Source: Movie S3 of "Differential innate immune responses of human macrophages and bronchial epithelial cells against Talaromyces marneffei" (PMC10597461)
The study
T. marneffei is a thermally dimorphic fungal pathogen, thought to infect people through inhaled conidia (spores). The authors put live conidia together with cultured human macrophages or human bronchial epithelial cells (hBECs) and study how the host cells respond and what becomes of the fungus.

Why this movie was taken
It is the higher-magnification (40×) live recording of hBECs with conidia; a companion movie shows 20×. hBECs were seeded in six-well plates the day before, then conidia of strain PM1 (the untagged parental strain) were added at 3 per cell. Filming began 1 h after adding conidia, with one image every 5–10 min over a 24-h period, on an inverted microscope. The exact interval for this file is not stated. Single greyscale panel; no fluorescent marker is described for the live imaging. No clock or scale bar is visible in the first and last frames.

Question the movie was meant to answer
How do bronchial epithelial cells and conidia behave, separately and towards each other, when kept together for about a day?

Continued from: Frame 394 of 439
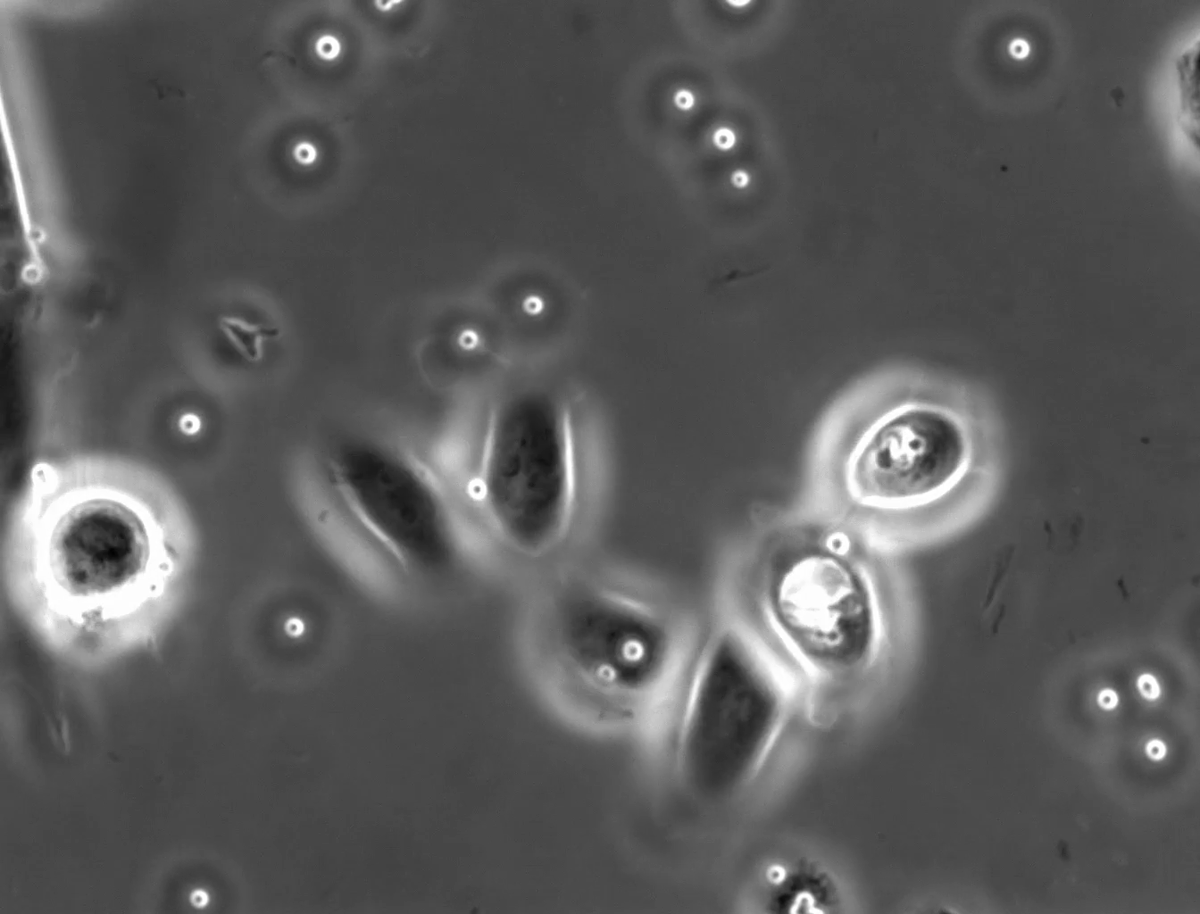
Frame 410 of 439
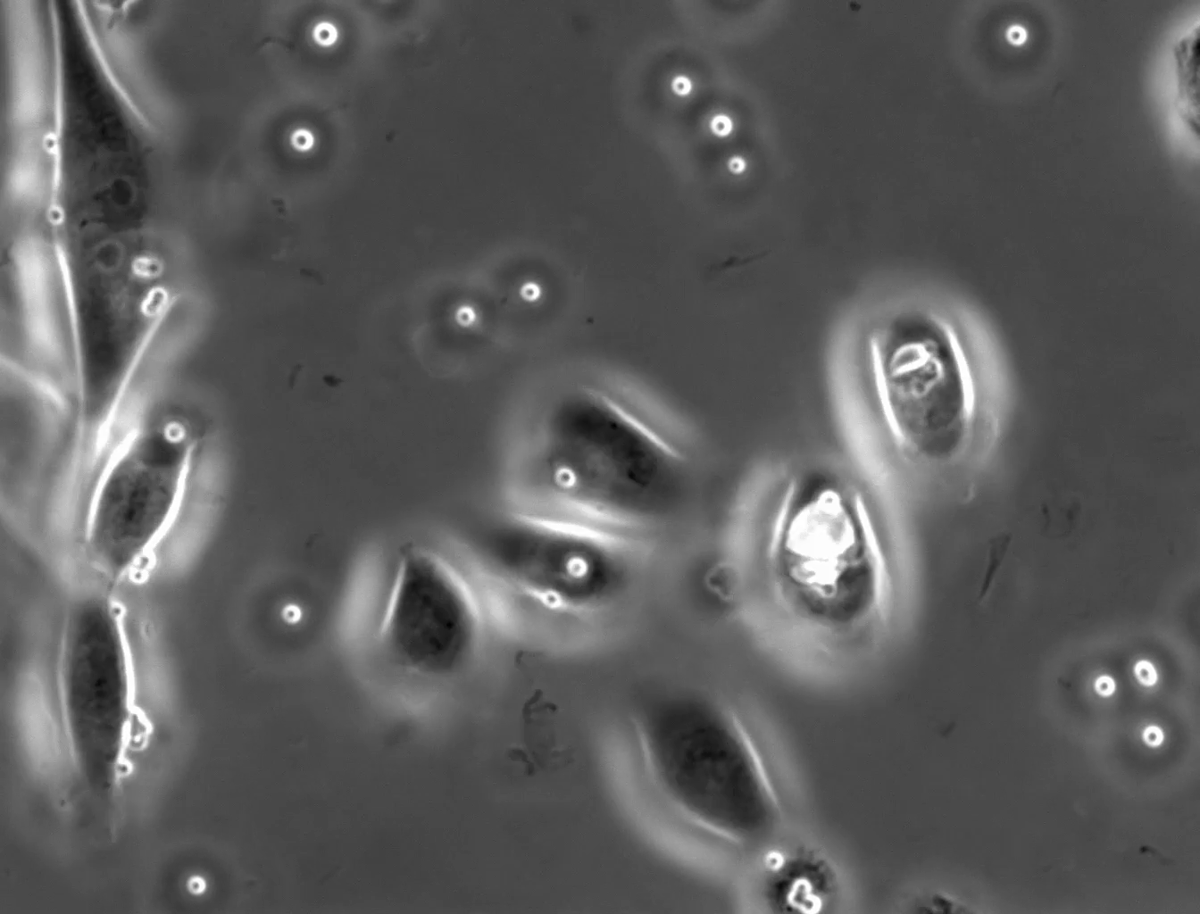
The clump-bearing edge cell has now divided, confirming that its rounding was mitotic and that even a heavy load of conidia does not stop cytokinesis. It cleaved within about five frames, only three or so exposures, into two round daughters that flattened over the next ten frames, elongating end to end with a narrow link still between them. Both inherited spores: a small pair stays beside the link on the upper daughter, while a larger clump lines the lower one's margin. The upper daughter then reached a free conidium, first by a fine strand and then with a thin lamella, and drew it slightly toward itself.

On the neighbouring edge cell, probably the large spindle coming back into view, two-lobed bodies look round or elongated by turns. That fits rotating conidial pairs, and a similar doublet on bare substrate has kept its shape since early in the movie; septate yeast remain possible.

The upper heavily loaded daughter now contains an elongated, loop-like outline among its rings, perhaps overlapping spores, a deformed vacuole or early fungal growth. Isolated free conidia remain without germ tubes.

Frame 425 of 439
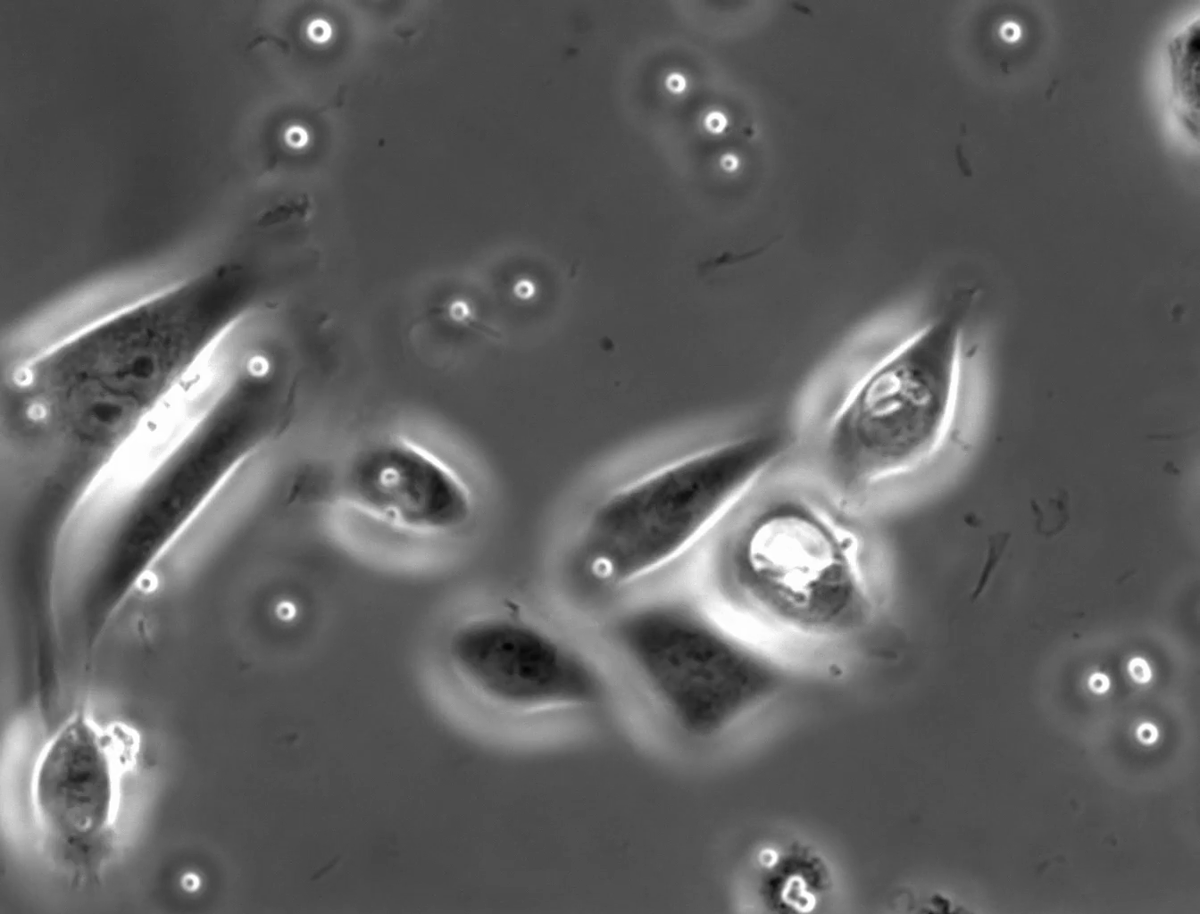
The upper daughter of the divided clump-bearing cell has completed a pickup: the free conidium it had just reached moved off its old spot and now rides at the cell's advancing tip, so adhesion overcame the spore's anchorage. The cell quickly stretched into a thin rod, while its sister rounded slightly and kept its clump. A long strand still joins or nearly joins them, perhaps a midbody remnant or retraction fibre. Only one spore of the pair beside the link stayed with the upper daughter; as the pair became single, a bright spore appeared at the sister's end of the link, so the other was probably handed over to her.

The neighbouring edge cell, probably the large spindle, swung round to lie alongside this daughter, with its lobed bodies still lining its margin. The two-spore cell left its neighbours with both conidia, while the one-spore and spore-free cells gathered around the heavily loaded daughters. Those daughters briefly met and rounded, then the upper respread. Its loop did not visibly lengthen, which weakens but does not exclude fungal growth. The lower's bright mass looks rounder, perhaps around a vacuole. Free conidia remain ungerminated.

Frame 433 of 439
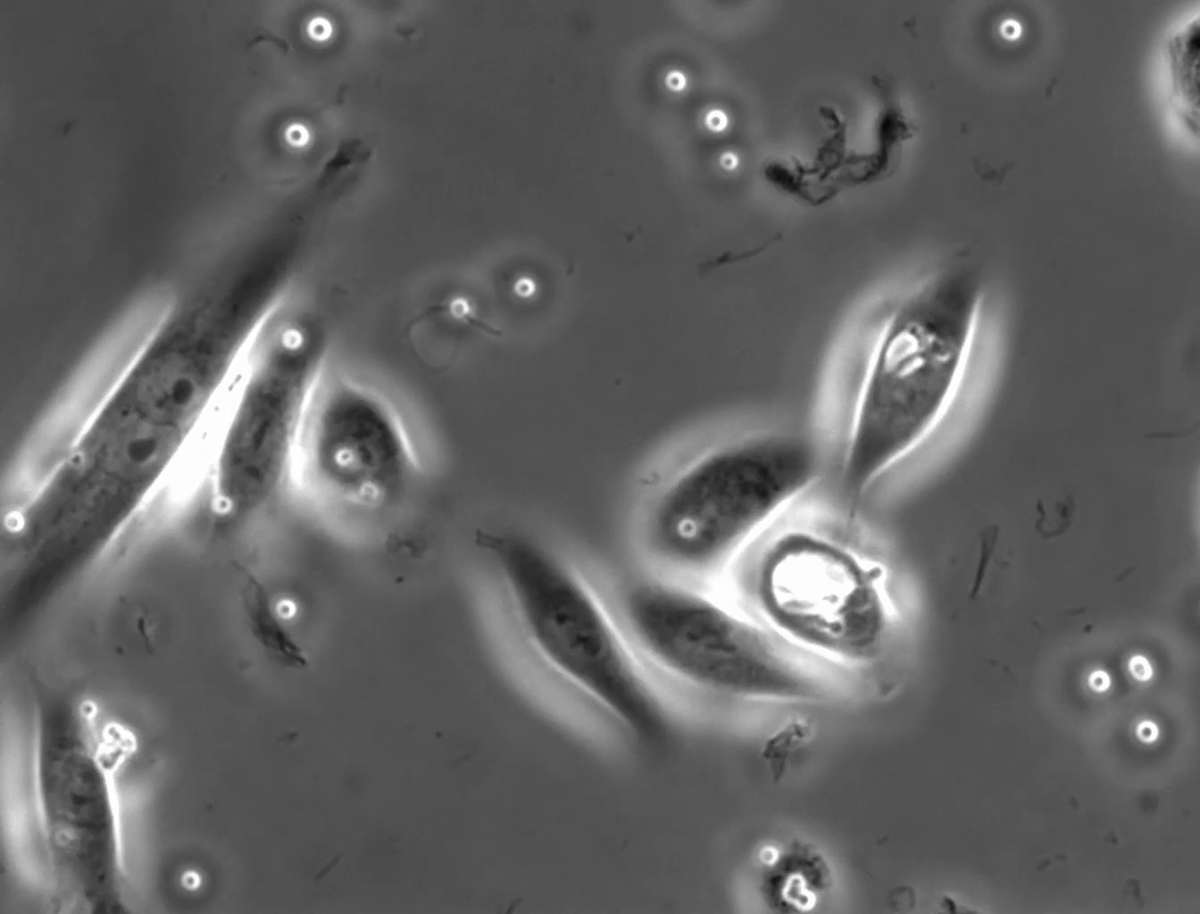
The upper daughter of the divided clump-bearing cell has pulled in its rear and separated from its sister. It stayed rod-like at first, then shortened quickly over the last few frames as the strand between them was lost, probably by myosin-driven tail retraction breaking the last tether. Both its spores survived: one stayed at the leading tip, and the tail spore was drawn up with the margin. The sister has respread into a spindle, keeping its clump; the single spore now distinct beside the clump came loose from it or is the one that crossed over from the upper daughter.

The neighbouring edge cell, probably the large spindle, stretched out, and two of its conidia moved apart, the bright one staying at the margin and the faint one over the body, so they are held separately. The two-spore cell joined this group with both spores.

The upper heavily loaded daughter elongated without its loop growing, further weakening the case for fungal growth. Its sister stayed compact around its bright mass. Free conidia remain ungerminated.

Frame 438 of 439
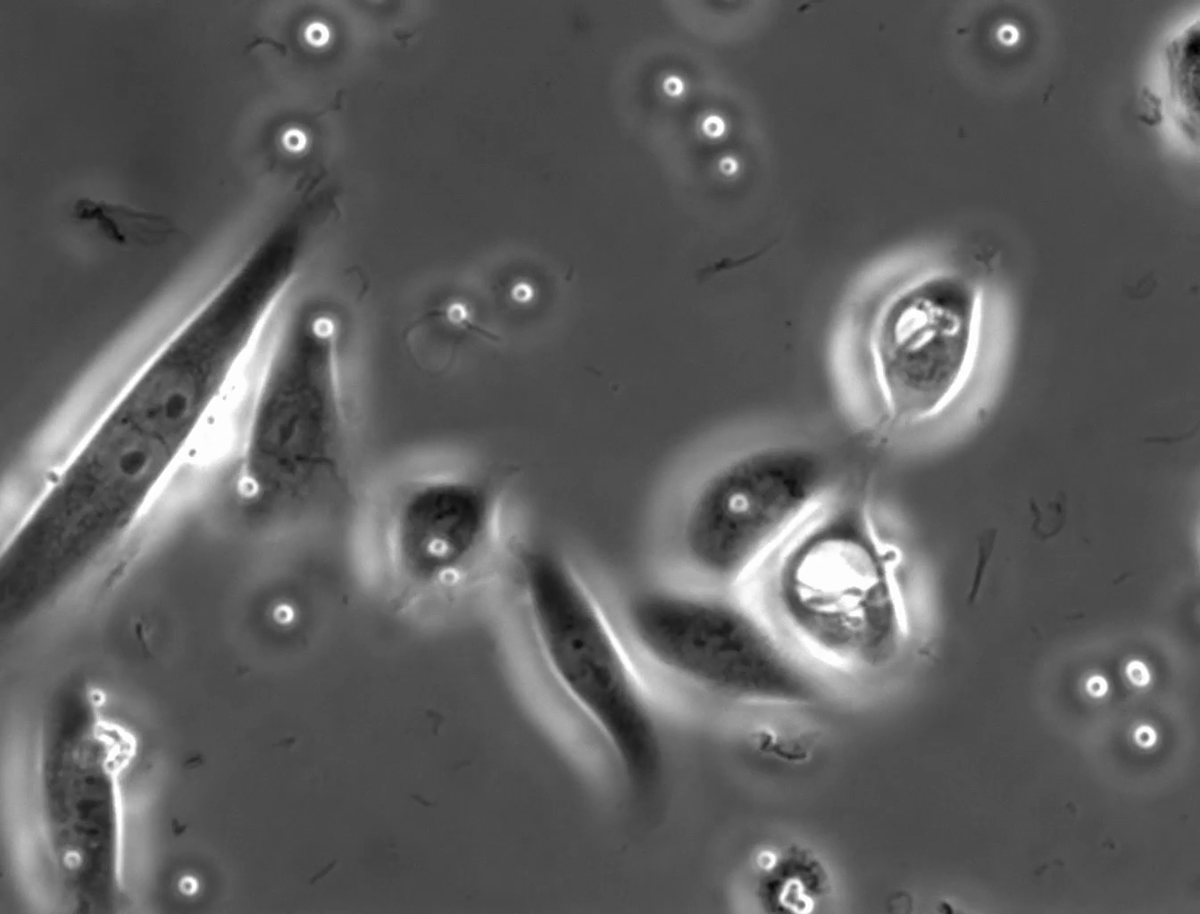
The two-spore cell has left the group it had just joined and crossed to the nearest spore-free cell, keeping both conidia. It extended a thin lamella ahead, then drew its body forward and became compact, consistent with actin-driven protrusion followed by myosin contraction. One spore stayed over the body and the other at the front margin. The upper daughter of the divided clump-bearing cell widened from a rod into a wedge, still holding a conidium near each end.

The heavily loaded daughters changed in opposite directions. The upper one shortened quickly, leaving a thin, beaded strand toward its sister, probably a retraction fibre, while its loop kept much the same size. The lower one began to respread, drawing out to a point along that strand; its bright contents now show internal outlines, which fits a vacuole with crowded spores better than one solid mass. One conidium rides just outside its margin, so at least that spore is on the surface, and uptake of the rest remains unproven.

At the movie's end, the epithelial cells are still motile, and free conidia show no germ tubes. Survival here does not show whether the conidia are viable.

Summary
Bronchial epithelial cells are the moving partner here: they crawl, probably by actin protrusion and myosin-driven retraction, and collect immobile conidia on contact. About two in five of the 439 frames repeat the one before, leaving about 268 distinct exposures; if they span 24 h, that is about 5.4 min each, which agrees with the stated 5–10 min. Hours below assume 24 h, counted from filming start.

At frame 1, spores lay on substrate, on cells and on a probably dying cell. By frame 108 (about 6 h), motile cells carried spores through repeated rounding and respreading. Some spores were later dropped, so part of the binding was superficial. By frame 229 (12.5 h), the most loaded cell held a pliable vacuole with spores at its rim; its outlined area about doubled by frame 314 and its interior brightened.

Spore-carrying cells then divided: the one-spore cell by frame 302 (16.5 h), the four-spore cell by 337 (18.4 h), the heavily loaded cell around 358–383 (20–21 h), and a clump-bearing cell at the field's edge by 410 (22.4 h). The large spindle rounded once (302) but respread without dividing. Cells remained motile at frame 438, while isolated free conidia showed no germ tubes.

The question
The movie answers this partly. Separately, epithelial cells in this sparse field migrate, touch, part and divide without forming a lasting sheet, though the 20× companion field is nearly confluent. Free conidia stay put, round and without germ tubes (compare frames 1, 229 and 438); their width rose by about 10–20%, but focus softened in parallel, so slight swelling is undecided. Together, cells bind, carry, sometimes drop and re-collect spores (frames 118, 229, 276, 425), and loaded cells survive and divide (302–410). No tracked carrier clearly died; the rough, dark cell already looked damaged at frame 1.

Uptake is probable in the vacuolated cell (229, 312), and bronchial cells do engulf this fungus in electron micrographs (PMC6966331), but a single plane cannot separate inside from outside, and one spore ends outside a loaded daughter's margin (438). Conidial viability, killing and growth inside cells remain unanswered, and without a spore-free control we cannot judge whether conidia altered host behaviour.

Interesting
1. Division distributes spores among daughters: the one-spore cell yielded an apparently spore-free daughter (frame 312), the four-spore cell two each (358). One spore probably even passed between sisters along their link (425). Division could dilute fungal load or spread it to more cells. Confidence is high for sharing, low for its consequence. Test by tracking labelled conidia and host membranes through many divisions, with an outside-only spore stain.

2. The loaded cell's vacuole deformed with the cell, grew (229–314) and probably passed mostly to one daughter, which later held a similar large bright compartment (383, 438). Bright-filled compartments with spore-like bodies also appear in many cells late in the 20× companion, so this is not one odd cell. It could be a spacious phagosome, a macropinosome or, less likely, fungal growth. Confidence is high for a pliable compartment, low for its identity. Test with LAMP1 and fluid-phase dextran, a fungal wall stain, confocal or electron microscopy, and macropinocytosis inhibitors.

3. A threaded spore was pulled about three spore diameters and rebounded to within one (322), then recoiled only partly from a later drag (383), whereas another free spore was picked up (425). Pickup may depend on cell traction exceeding anchorage. The retraction-fibre identity is moderately likely. Test with membrane and chitin dyes, varied laminin or fibronectin coatings, and myosin inhibition.

